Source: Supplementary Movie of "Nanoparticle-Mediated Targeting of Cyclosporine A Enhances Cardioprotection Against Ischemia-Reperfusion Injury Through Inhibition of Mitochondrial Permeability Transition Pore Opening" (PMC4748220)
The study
The authors make PLGA nanoparticles carrying either cyclosporine A, an inhibitor of mitochondrial permeability transition pore opening, or the fluorescent marker FITC, and test them in mouse hearts after ischemia-reperfusion and in cultured cardiomyocytes.

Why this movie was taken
It accompanies the time-lapse uptake experiment in primary neonatal rat ventricular myocytes. Cells were loaded with TMRM (red, held by mitochondria that have a membrane potential, lost when it dissipates) and Hoechst (blue, nucleus), then given FITC nanoparticles (green) and 300 µM hydrogen peroxide to mimic oxidative stress. Confocal imaging at 37 °C in calcium-free medium to limit contraction, one image every 15 s; printed clock 0 to 435 s. Three panels of the same field, apparently red with blue, green with blue, and merge. The matching figure also mentions FCCP, a protonophore that abolishes the potential; whether and when it is added in this movie is not stated. No scale given.

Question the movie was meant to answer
How do the TMRM and nanoparticle signals change over time in individual mitochondria, and are they related?

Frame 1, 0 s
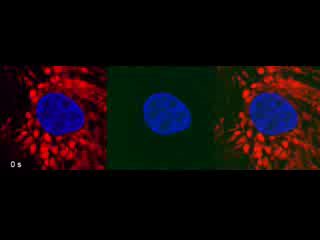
The mitochondria of this neonatal ventricular myocyte are polarised at the start: TMRM is concentrated in discrete bodies packed around a single smooth, oval, Hoechst-stained nucleus. They appear as short ovals and beads on one side and closer-packed, partly aligned rows on the other, perhaps following myofibrils, which are not labelled here. Respiratory-chain proton pumping keeps the matrix strongly negative, so this cationic dye accumulates there, and the same gradient drives the ATP synthesis on which a beating cell depends.

Peroxide threatens that state. Oxidative stress, especially with matrix calcium loading, is known to favour opening of the permeability transition pore, a large inner-membrane conductance that collapses the potential and can swell and rupture mitochondria. Cyclosporine A delays opening by binding cyclophilin D, but the particles here carry only FITC, so the movie tests where the carrier goes, not protection by the drug.

FITC shows only a faint, even haze with no puncta, so no particle accumulation is detectable yet. The clock does not say how long peroxide has been present, but no widespread depolarisation is evident. The rounded profiles could be early swelling or fragmentation, or simply perinuclear mitochondria cut in cross-section. What follows should show whether FITC appears at individual mitochondria before, during or after their TMRM loss.

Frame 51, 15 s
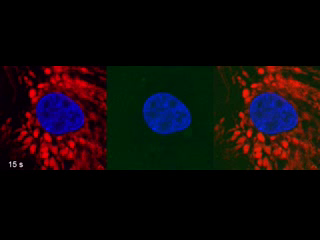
The mitochondria hold their membrane potential over these 15 s. The same TMRM-loaded ovals sit in the same places around the nucleus and none has clearly emptied; the sharper detail comes from lighter compression than in the first frame, not from a change in the cell. A lag is plausible even if peroxide is already present. In other cells, glutathione and peroxiredoxins consume peroxide before damage builds up, and calcium-free medium probably slows the matrix calcium loading that favours pore opening. The unchanged spacing of the organelles also shows no contraction between the two time points.

A long, thin, weakly TMRM-positive thread can now be made out beyond the ovals, possibly a filamentous mitochondrion of this cell or a neighbour. If so, fragmentation is not universal, though the perinuclear ovals could still be swollen.

FITC remains a diffuse haze. A barely brighter patch beside the nucleus is too faint to call nanoparticle uptake, so the order of FITC arrival and TMRM loss is still open.

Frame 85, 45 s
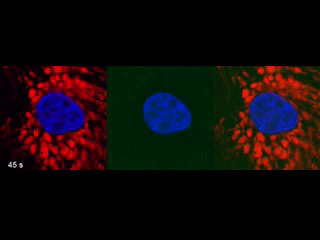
The mitochondrial population stays polarised through 45 s. The large TMRM-loaded ovals beside the nucleus keep their signal and their places, with no wave of loss spreading between them. Pore opening in a single mitochondrion would be expected to empty it of TMRM within seconds, so at this sampling it should show as a bright oval going dark from one image to the next, and none of these clearly does. Their unchanged outlines also give no sign of progressive swelling.

Small differences appear between 30 and 45 s: a thin TMRM-positive profile becomes visible against the nuclear edge, and a few outlying mitochondria look fainter. Slight focal drift or short organelle movements probably explain both; regained potential at one place and early depolarisation at another is possible but unproven.

FITC still shows no puncta. The faint patch noted beside the nucleus at 15 s is gone by 30 s, so it was most likely compression, not nanoparticles. Neither uptake nor TMRM loss has therefore measurably begun.

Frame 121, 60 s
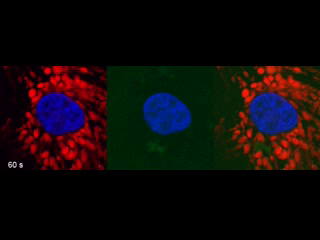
A small group of mitochondria just below the nucleus has lost its membrane potential, the first clear depolarisation in this cell. The large TMRM-loaded ovals there at 45 s have gone dark or faint by 60 s, while adjacent ones stay bright, so the failure is local rather than cell-wide. Loss within one 15 s interval fits abrupt permeability transition pore opening under peroxide, though focal drift or movement could contribute, since some neighbouring profiles also changed shape or brightness.

A weak, irregular FITC-channel patch appears in the same gap, matching the site of TMRM loss in the merge. Both changes fall between the same two images, so their order is unresolved. Nanoparticles may have gathered on or entered damaged mitochondria, but the patch does not show which. Alternatively, FITC already present may have been unmasked as TMRM, which can absorb its emission, left, or oxidised flavoproteins may have brightened on depolarisation.

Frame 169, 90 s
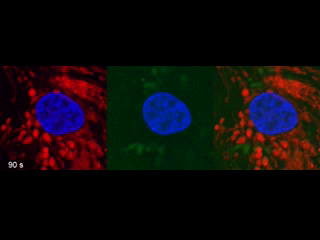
Depolarisation is spreading as separate local failures, and the first one is already partly reversing. By 75 s a second cluster of mitochondria, just above the nucleus, has lost TMRM, while bright neighbours and the nucleus keep their places, so focal drift is an unlikely cause. FITC-channel signal appears in the same gap, including an elongated body about the size of a mitochondrion, and the earlier patch below the nucleus still shows FITC-channel signal without TMRM. This strengthens the pairing of the two signals, but both again change within one 15 s interval. Signal filling a whole mitochondrial profile could be gathered particles or released FITC, yet unmasking or flavoprotein fluorescence would look similar.

By 90 s the far end of the patch below the nucleus is fully recharged after about 30 s, and the cluster above it begins to recharge, with FITC-channel signal falling at both. New mitochondria fail on both sides of the nucleus and gain FITC-channel bodies. However, nuclear texture changes sharply and thin TMRM-positive threads appear, so the optical plane has shifted; the many dimmer profiles without a FITC-channel body probably left the plane rather than depolarised. Many mitochondria remain polarised.

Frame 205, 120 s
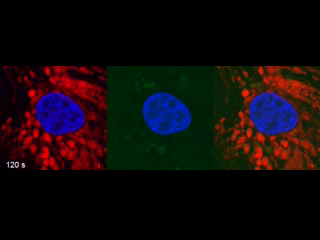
Depolarised mitochondria are recharging in sequence. By 105 s the cluster just above the nucleus, empty at 75 s, has regained much of its TMRM while its FITC-channel signal returns almost to background, a recovery of about 30 s. By 120 s TMRM returns farther above the nucleus and in the ovals on the sparse-margin side of the gap below it. The centre of that gap, which failed first, stays largely empty after 60 s. The nucleus now looks the same from image to image, so refocusing is an unlikely explanation for the site-by-site changes, though it may add to the general brightening at 105 s. Pumping by the respiratory chain has probably outpaced the proton leak again. Brief pore opening or another transient inner-membrane conductance could cause this; in other cardiac cells, oxidative stress triggers such flickers.

The FITC-channel signal fades where TMRM returns, most clearly on the sparse-margin side of the gap, and persists where it does not. The elongated body above the nucleus dims but remains, with some TMRM overlap. This inverse coupling in both directions weakens stable particle uptake as the sole source and favours reversible optical unmasking or flavoprotein oxidation, although loosely bound particles could leave. Which signal reverses first remains unresolved.

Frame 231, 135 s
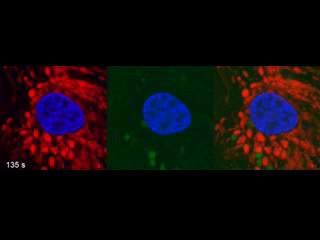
Depolarisation has moved to a different set of mitochondria while the earlier ones recover. Between 120 and 135 s, two or three large ovals farther below the nucleus lose TMRM, as does a strip against the nuclear edge, while an oval directly beside them stays bright. That sharp boundary argues against a focus shift and suggests each mitochondrion, or small coupled group, fails on its own, as in known oxidant-induced flickering.

FITC-channel signal now fills the newly emptied profiles as distinct mitochondrion-sized bodies. The elongated body above the nucleus and the weak patch below it have almost disappeared, and TMRM has filled in at both sites, extending the recovery seen at 120 s.

Signal that switches organelles within 15 s is hard to explain by particles steadily accumulating. Unmasking of FITC as TMRM leaves, or flavoprotein oxidation, fits better, although rapid binding and release of particles remains possible. Because both signals still change together between images, their order is unresolved.

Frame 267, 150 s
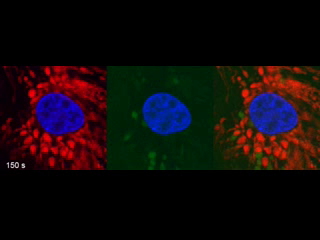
Depolarisation reaches another mitochondrion while the previous set stays down. A TMRM-bright oval beside the nucleus, on the side facing the sparse cell margin, empties between 135 and 150 s. The large oval farther along the same nuclear edge keeps its potential and the nucleus does not move, so this is again a local failure rather than a focal shift. An adjoining profile only thins or changes shape, perhaps because it belongs to a separate electrical unit.

FITC-channel signal appears at the emptied site in the same interval, as a compact body of similar size. The bodies far below the nucleus persist with TMRM still low, and a smaller one joins them, so those failures outlast one sampling interval and may or may not recover.

Appearance within 15 s at one organelle still fits unmasking or flavoprotein oxidation better than gradual uptake, though rapid particle entry remains possible. Peroxide-treated cells without FITC particles would test for autofluorescence.

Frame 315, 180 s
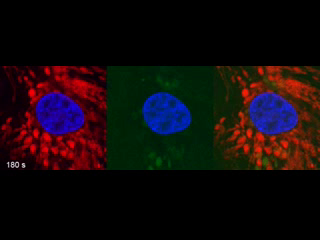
Depolarisation keeps flickering between individual mitochondria instead of accumulating. By 165 s a bright oval far below the nucleus loses TMRM while its immediate neighbour regains it. The FITC-channel signal makes the opposite exchange, brightening in the emptied profile and fading from the refilled one. Opposite changes so close together are hard to explain by focus and imply separate inner-membrane control in each organelle.

By 180 s the mitochondrion beside the nucleus that emptied at 150 s has regained TMRM, and its FITC-channel body has nearly gone. Its inner membrane therefore stayed intact enough to recharge after roughly 30 s, which fits transient pore opening or another reversible conductance better than rupture. Above the nucleus, a group loses TMRM and gains FITC-channel signal, so that region fails again, though not demonstrably in the same organelles.

This repeated reversibility further favours unmasking or flavoprotein oxidation over lasting nanoparticle uptake. At 15 s sampling, neither signal consistently leads.

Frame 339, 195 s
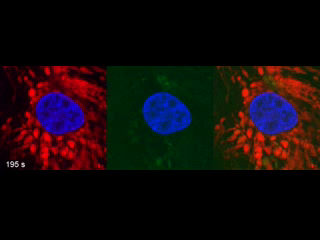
Recovery now dominates below the nucleus, where a depolarised mitochondrion recharges between two neighbours that stayed bright. By 195 s TMRM fills the gap between those ovals, turning them into a nearly continuous column. Separate recharged organelles lying end to end would look the same as a fused one, so the column does not demonstrate fusion. The nucleus and adjoining ovals keep their places, arguing against refocusing.

The FITC-channel body in that gap disappears over the same interval, while its neighbour farther from the nucleus dims but persists where TMRM remains low. The reciprocal relation thus holds organelle by organelle. It still favours unmasking or flavoprotein oxidation, with respiration probably restoring the potential once the leak closed.

Above the nucleus, FITC-channel signal persists in the TMRM-poor region, so that group has not clearly recovered. A very faint haze also appears toward the sparse margin, where some mitochondria look dimmer or thinner; this may be new depolarisation, but movement could explain it.

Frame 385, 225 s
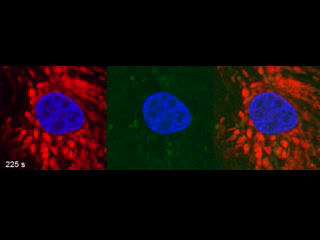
Depolarisation moves to mitochondria on the sparse-margin side while earlier failures recharge. By 210 s a TMRM-bright profile there empties, together with a small neighbour. The adjoining unit, the one that failed at 150 s and recovered by 180 s, stays charged, and the newly failing profile had stayed charged through that earlier event. Touching mitochondria therefore fail at different times here, as separate electrical units, rather than one organelle flickering twice. By 225 s an outlying oval at the margin also loses TMRM, although it was bright at 210 s, as do a small one above the nucleus, one below it and one on the far side.

FITC-channel bodies appear at these sites in the same intervals. Conversely, far below the nucleus TMRM refills an oval by 210 s as its FITC-channel signal goes, and above the nucleus partial TMRM return accompanies fading by 225 s. The faint haze toward the margin at 195 s was probably the start of failure there, since TMRM had also slipped slightly.

Most organelles stay charged, yet TMRM signal in the nucleus, which has no mitochondria, has risen to more than twice its starting level. Dye leaving the matrix could cause this, as could continued loading.

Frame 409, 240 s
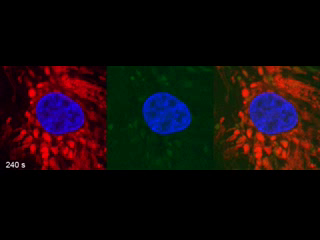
The mitochondrion on the sparse-margin side that emptied at 210 s is beginning to recharge. By 240 s some TMRM has returned between the still-charged neighbours, and its FITC-channel body has dimmed. Proton pumping is probably overtaking the leak, with recovery still incomplete after about 30 s, slower than in the adjoining unit that failed at 150 s. The outlying mitochondrion and the small one above the nucleus keep FITC-channel signal and little TMRM, so recovery is not synchronised.

Failure also reaches the aligned mitochondria at the far upper side, a population that had stayed quiet. Several elongated profiles there lose TMRM by 240 s, one of them more than half, and gain FITC-channel streaks of matching shape; a broader patch nearer the nucleus dims slightly. The nucleus holds its texture and edge sharpness, so refocusing is not the cause. Alignment does not protect these organelles, although they began to flicker later than the perinuclear ones. A thin strip against the upper nuclear edge also loses some TMRM with only a weak FITC-channel rise.

Most mitochondria remain charged. The opposite changes at both the recovering and the newly failing sites again argue against stable particle retention, without showing which signal leads.

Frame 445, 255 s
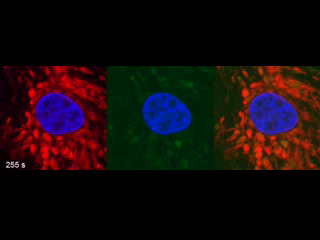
Recharging and new failure continue side by side. On the sparse-margin side, the mitochondrion that emptied at 210 s now holds as much TMRM as before, in a profile continuous with its charged neighbour. Its FITC-channel body is almost gone, so the recovery under way at 240 s is complete after roughly 45 s.

Below the nucleus, on the side away from the sparse margin, an oval that was TMRM-bright at 240 s dims by about a third and gains a FITC-channel body of its own size. Much TMRM remains, suggesting partial depolarisation, or a loss caught midway. Close neighbours stay bright, so this is again local.

Among the aligned mitochondria on the far upper side, one elongated profile regains TMRM while another deepens its loss, to about half its level at 225 s, under a clear FITC-channel body. The nucleus keeps its texture, so these opposite moves are flickering in that population rather than defocus.

Coexistence of both signals in one organelle fits graded unmasking or flavoprotein oxidation, but does not exclude particles. FITC-channel signal has also crept up in mitochondria that keep their TMRM, while the nucleus shows no such rise. Unmasking by TMRM loss alone does not readily explain that; gradual FITC accumulation or flavoprotein oxidation would.

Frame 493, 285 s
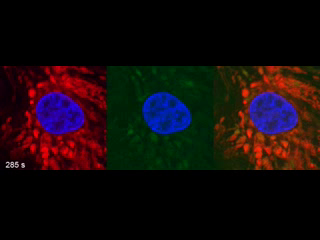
Charge returns to one mitochondrion while neighbouring units slip. The oval below the nucleus that was partly depolarised at 255 s has regained TMRM by 270 s and lost most of its FITC-channel body, so that failure lasted no more than about 15 to 30 s.

Meanwhile a large oval directly beneath the nucleus, already slightly dimmer at 255 s, dims further at 270 and 285 s, gaining FITC-channel signal while keeping most of its TMRM. This slower, graded loss looks more like a growing proton leak, or respiration faltering under oxidant, than an abrupt full pore opening. Its outline also broadens, perhaps from matrix swelling, or because TMRM fills the space beside it. A small mitochondrion toward the sparse margin also dims as FITC-channel signal builds there, while an adjacent oval stays bright.

Above the nucleus on that side, an elongated mitochondrion loses nearly half its TMRM by 285 s as its FITC-channel profile brightens. The far upper failed profile stays depolarised.

TMRM signal in the nucleus has now reached about three times its starting level. The mitochondria are therefore charged against a rising background outside them, which suggests that many leak dye before they visibly empty, though continued dye loading could contribute.

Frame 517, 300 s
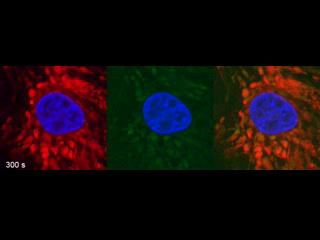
Depolarisation broadens from scattered single failures to many mitochondria weakening together. By 300 s a small oval tucked against the underside of the nucleus, already dimmer at 285 s, has lost about a third of its 270 s TMRM and gained a FITC-channel body. The large oval near it, already slipping, barely changes further.

The aligned mitochondria on the far upper side trade places. The profile that had been depolarised since about 255 s recharges, and its FITC-channel body fades, while several parallel neighbours lose TMRM, one of them more than half, under matching elongated FITC-channel profiles. The nucleus keeps its texture and outline, so this is reciprocal flickering, not a shift of focus. Recovery after about 45 s shows that respiration there can still recharge an organelle.

Weaker FITC-channel signal also emerges across the region below the nucleus, including in mitochondria that still hold TMRM. This suggests shared, partial depolarisation or flavoprotein oxidation, perhaps because antioxidant reserve is running down and neighbouring mitochondria pass on oxidant stress, as known in other cardiac cells. Gradual FITC accumulation in many organelles remains possible. Most large ovals stay charged, so this is not total collapse.

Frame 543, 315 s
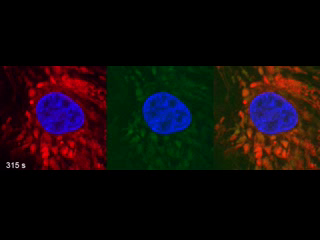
Partial depolarisation now spreads through the mitochondria on the sparse-margin side below the nucleus. By 315 s an oval just off the nuclear edge, TMRM-bright at 300 s, has dimmed and gained FITC-channel signal. Its elongated neighbours toward the margin shift the same way, and a more distant triangular one does so slightly. All keep some TMRM, so this looks like a growing proton leak or faltering respiration shared between neighbours, rather than full pore opening in each. The large, already weakened oval beneath the nucleus has not recovered.

The small oval beside it moves the opposite way, regaining some TMRM as its FITC-channel body fades, so even now failure can be reversed. Among the far upper aligned mitochondria, the parallel FITC-channel profiles weaken as their TMRM recovers slightly, while the one that recharged by 300 s stays charged. The nucleus holds its texture and edge, so these are small reversals within that population, not focus, and the group failure seen there at 300 s was partly transient. Mixed directions among close neighbours still favour a reversible optical or flavoprotein change as a large part of the FITC-channel signal, over steady particle uptake alone.

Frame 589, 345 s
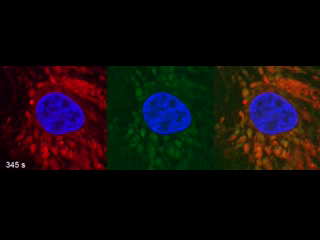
Mitochondria across the perinuclear region now lose membrane potential together, shifting the cell from isolated flickers toward shared decline. By 330 s an oval below the nucleus, bright at 315 s, dims and gains FITC-channel signal. By 345 s the column beside it, its clustered neighbours and the sparse-margin group have also dimmed, and the FITC-channel signal outlines many of them. The nucleus holds its outline and brightness, so defocus is a poor explanation. Only a partial recharging among the far upper aligned mitochondria, at 330 s, runs against these losses, and no perinuclear one offsets them.

The fall is graded, with residual TMRM in most profiles, which suggests a growing proton leak or failing respiration as oxidant defences run down, rather than simultaneous full pore opening. This makes the shared weakening inferred at 300 s more secure. FCCP could also depolarise the whole population, but its addition is not shown. Two small round TMRM-bright bodies near the nucleus stay bright, arguing against bleaching alone.

FITC-channel signal rising in so many organelles fits unmasking or flavoprotein oxidation, though particle entry through damaged membranes is not excluded.

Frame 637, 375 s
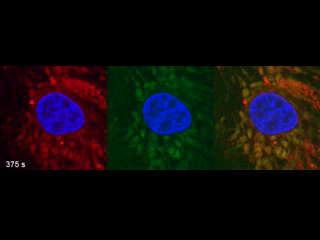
The perinuclear mitochondria continue to lose membrane potential together, and the decline seen at 345 s is becoming cell-wide. TMRM falls at 360 s and again by 375 s in the column, its clustered neighbours and the sparse-margin group, and none clearly recharges. The mitochondria keep their outlines and places, so they depolarise without visible rupture or obvious swelling. A stepwise fall over about 30 s fits proton leak outpacing respiration; asynchronous pore openings across the population, or unrecorded FCCP, could look similar.

The aligned population on the far upper side dims less, but small TMRM-channel puncta now stand out there. Like the two persistent round bodies, these may be lysosomes or autofluorescent material rather than charged mitochondria, so the round bodies were weaker evidence against bleaching than I suggested at 345 s.

FITC-channel signal fills nearly every dimming mitochondrion, including those above the nucleus. Such organelle-wide filling again fits unmasking or flavoprotein oxidation, without excluding particle-derived FITC; neither signal clearly leads.

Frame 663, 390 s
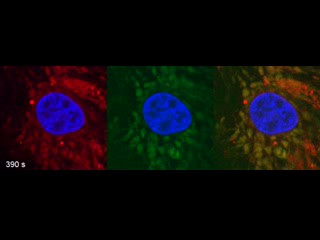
The perinuclear mitochondria lose still more membrane potential, although most still hold roughly two to three times the TMRM signal of the cytosol between them. Between 375 and 390 s the column, the clustered ovals and the sparse-margin group below the nucleus all dim together. None recharges, so the proton pumping that rescued single mitochondria earlier is no longer keeping up. Cytosolic and nuclear TMRM signal falls as well, so dye released from the matrix is now leaving the cell or fading, rather than building up outside the mitochondria. The nucleus and mitochondrial outlines hold, so neither defocus nor gross rupture explains the loss. Late FCCP remains possible, but the fall continues at the same gradual pace rather than in one step.

The FITC-channel signal still fills these mitochondria but hardly rises as TMRM falls further. A plateau would be expected if flavoproteins were nearly fully oxidised or little TMRM remained to mask FITC; particle binding that had saturated could look the same.

The round bodies stay bright and a small punctum stands out toward the sparse margin, supporting a non-mitochondrial or potential-independent source. The far upper aligned region also retains more TMRM-channel signal, but its diffuse texture no longer proves charged mitochondria.

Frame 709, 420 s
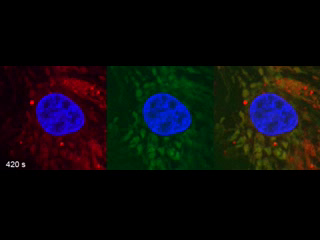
The mitochondria remain depolarised, and TMRM is still draining from this cell. The patch just above the nucleus that stood out at 390 s dims by 405 s and again by 420 s, losing about two fifths of its signal, while the perinuclear ovals below fade slightly further and none recharges. Because most earlier losses reversed within about 15 to 75 s, sustained failure now suggests that respiration can no longer restore the gradient, although unrecorded FCCP would look the same. Late sustained depolarisation after a phase of oscillation is also known in neonatal rat ventricular myocytes after ischemia (PMC9852550). Nuclear TMRM signal falls slowly as well, so dye is probably leaving the cytosol, with some bleaching possible.

The FITC-channel signal still fills the same intact mitochondrial profiles without clearly rising below the nucleus, extending the plateau, but in the draining patch above the nucleus it continues to rise. So the inverse relation persists where TMRM is still being lost. That fits late unmasking or flavoprotein oxidation; saturated or retained particles remain possible, since without recharging there is no reversal to test them.

The far upper aligned region also weakens but keeps diffuse TMRM-channel signal. The round bodies barely change, further evidence that their signal does not depend on mitochondrial potential.

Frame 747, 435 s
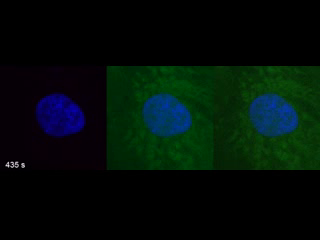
The mitochondria give no sign of recharging, but this last step cannot be read simply as further depolarisation. Between 420 and 435 s the remaining TMRM-channel signal drops to the black level everywhere, including the cytosolic haze, the far upper region and the round bodies, after a decline of only a few per cent per image. Hoechst dims by more than a third and the nuclear edge blurs in the same interval, although DNA staining does not depend on mitochondrial potential, so a change in focus, acquisition or display contributes. FCCP addition could have discharged any remaining gradient and disturbed focus, but it is not shown, and dye would normally clear the cytosol more slowly.

FITC-channel signal becomes a diffuse haze, with blurred mitochondrial profiles still visible. It rises strongly over the nucleus and cytoplasm, less at the sparse margin, and hardly at the mitochondria themselves. A uniform rise in background therefore does not account for it; blurring of mitochondrial signal across the cell, or release of FITC into the cytosol, could. The round bodies' disappearance makes my potential-independent reading less secure.

The better evidence remains the earlier frames: the two signals are inversely related, organelle by organelle and reversibly at first, then across the cell. They do not resolve which comes first or prove nanoparticle uptake.

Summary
Cardiomyocyte mitochondria hold TMRM while respiratory proton pumping outpaces inner-membrane leak. This cell stayed charged until 45 s. From 60 s, single mitochondria or small groups abruptly lost potential while neighbours stayed charged, then most recharged, usually after 15 to 75 s. In the column below the nucleus, one stretch failed at 60 s and refilled between 90 and 135 s; another failed at 135 s and refilled between 165 and 210 s. The flickers began around the nucleus and reached the far upper aligned mitochondria by 240 s, where one recharged as late as 300 s. The focal plane shifted between 75 and 90 s, so that step is less secure; otherwise focus held until 420 s. From about 90 to 285 s, TMRM signal in the nucleus roughly tripled, suggesting that dye was leaking from many mitochondria before they visibly dimmed, though continued loading is possible. From 285 s losses became graded and shared, and from 330 to 420 s nearly all mitochondria discharged further without visible rupture, keeping some TMRM above the cytosol. Transient pore opening probably explains the flickers; growing leak or failing respiration probably explains the decline, though unrecorded FCCP remains possible. The blackout at 435 s partly reflects focus, acquisition or display.

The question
Partly. TMRM and the FITC-channel signal are inversely related in individual mitochondria. Apart from the step with the focal shift, every clear abrupt TMRM loss up to 330 s (28 patches) came with a FITC-channel rise, and every clear recharging (24) with a fall. At 165 s close neighbours changed in opposite directions. A slower component lies on top: FITC-channel signal also crept up by about 40% by 270 s in mitochondria whose TMRM had not fallen, while the nucleus showed no such rise. It then filled most mitochondria during the decline and levelled off from about 390 s. In the flickers neither signal clearly leads within 15 s; in the slow phase FITC-channel signal rises before mitochondrial TMRM falls, though self-quenched TMRM could hide an earlier loss. None of this proves particle uptake, since unmasking or flavoprotein oxidation could look similar.

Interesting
First, the FITC-channel signal has a reversible part and a slow, mostly one-way part. The reversal is secure, and so is the slow rise; their causes are not. The reversible part fits unmasking or flavoprotein oxidation, or reversible particle binding; the slow part could be real accumulation of FITC or growing oxidation. Peroxide without particles, particles without TMRM, and particles carrying a far-red dye would separate these.

Second, adjoining stretches of the column empty in one step but refill in several (60 to 135 s, 135 to 210 s), while other touching mitochondria fail at different times. Mitochondria may share a trigger or be electrically coupled when failing, yet recharge individually. I am moderately sure of the pattern, from two events on one line. Sub-second imaging, with a matrix-targeted photoactivatable protein to map continuity, would test it.

Third, abrupt, reversible flickers give way to graded, collective loss. The trigger need not be peroxide alone: illuminating TMRM itself drives reversible, cyclosporine-sensitive flickers in myotubes (PMC4244163), and transient then permanent pore opening has been modelled for cardiomyocytes under such light stress (PMC9146742). Nor need the flickers be the pore: in neonatal rat ventricular myocytes after ischemia, glutathione ester suppressed the oscillations and cyclosporine A did not, although late sustained depolarisation was less frequent with cyclosporine A (PMC9852550). The change of phase here is fairly clear, the mechanism uncertain. A no-peroxide control at the same illumination, cyclosporine A and glutathione ester, with FCCP timing recorded, would test it.

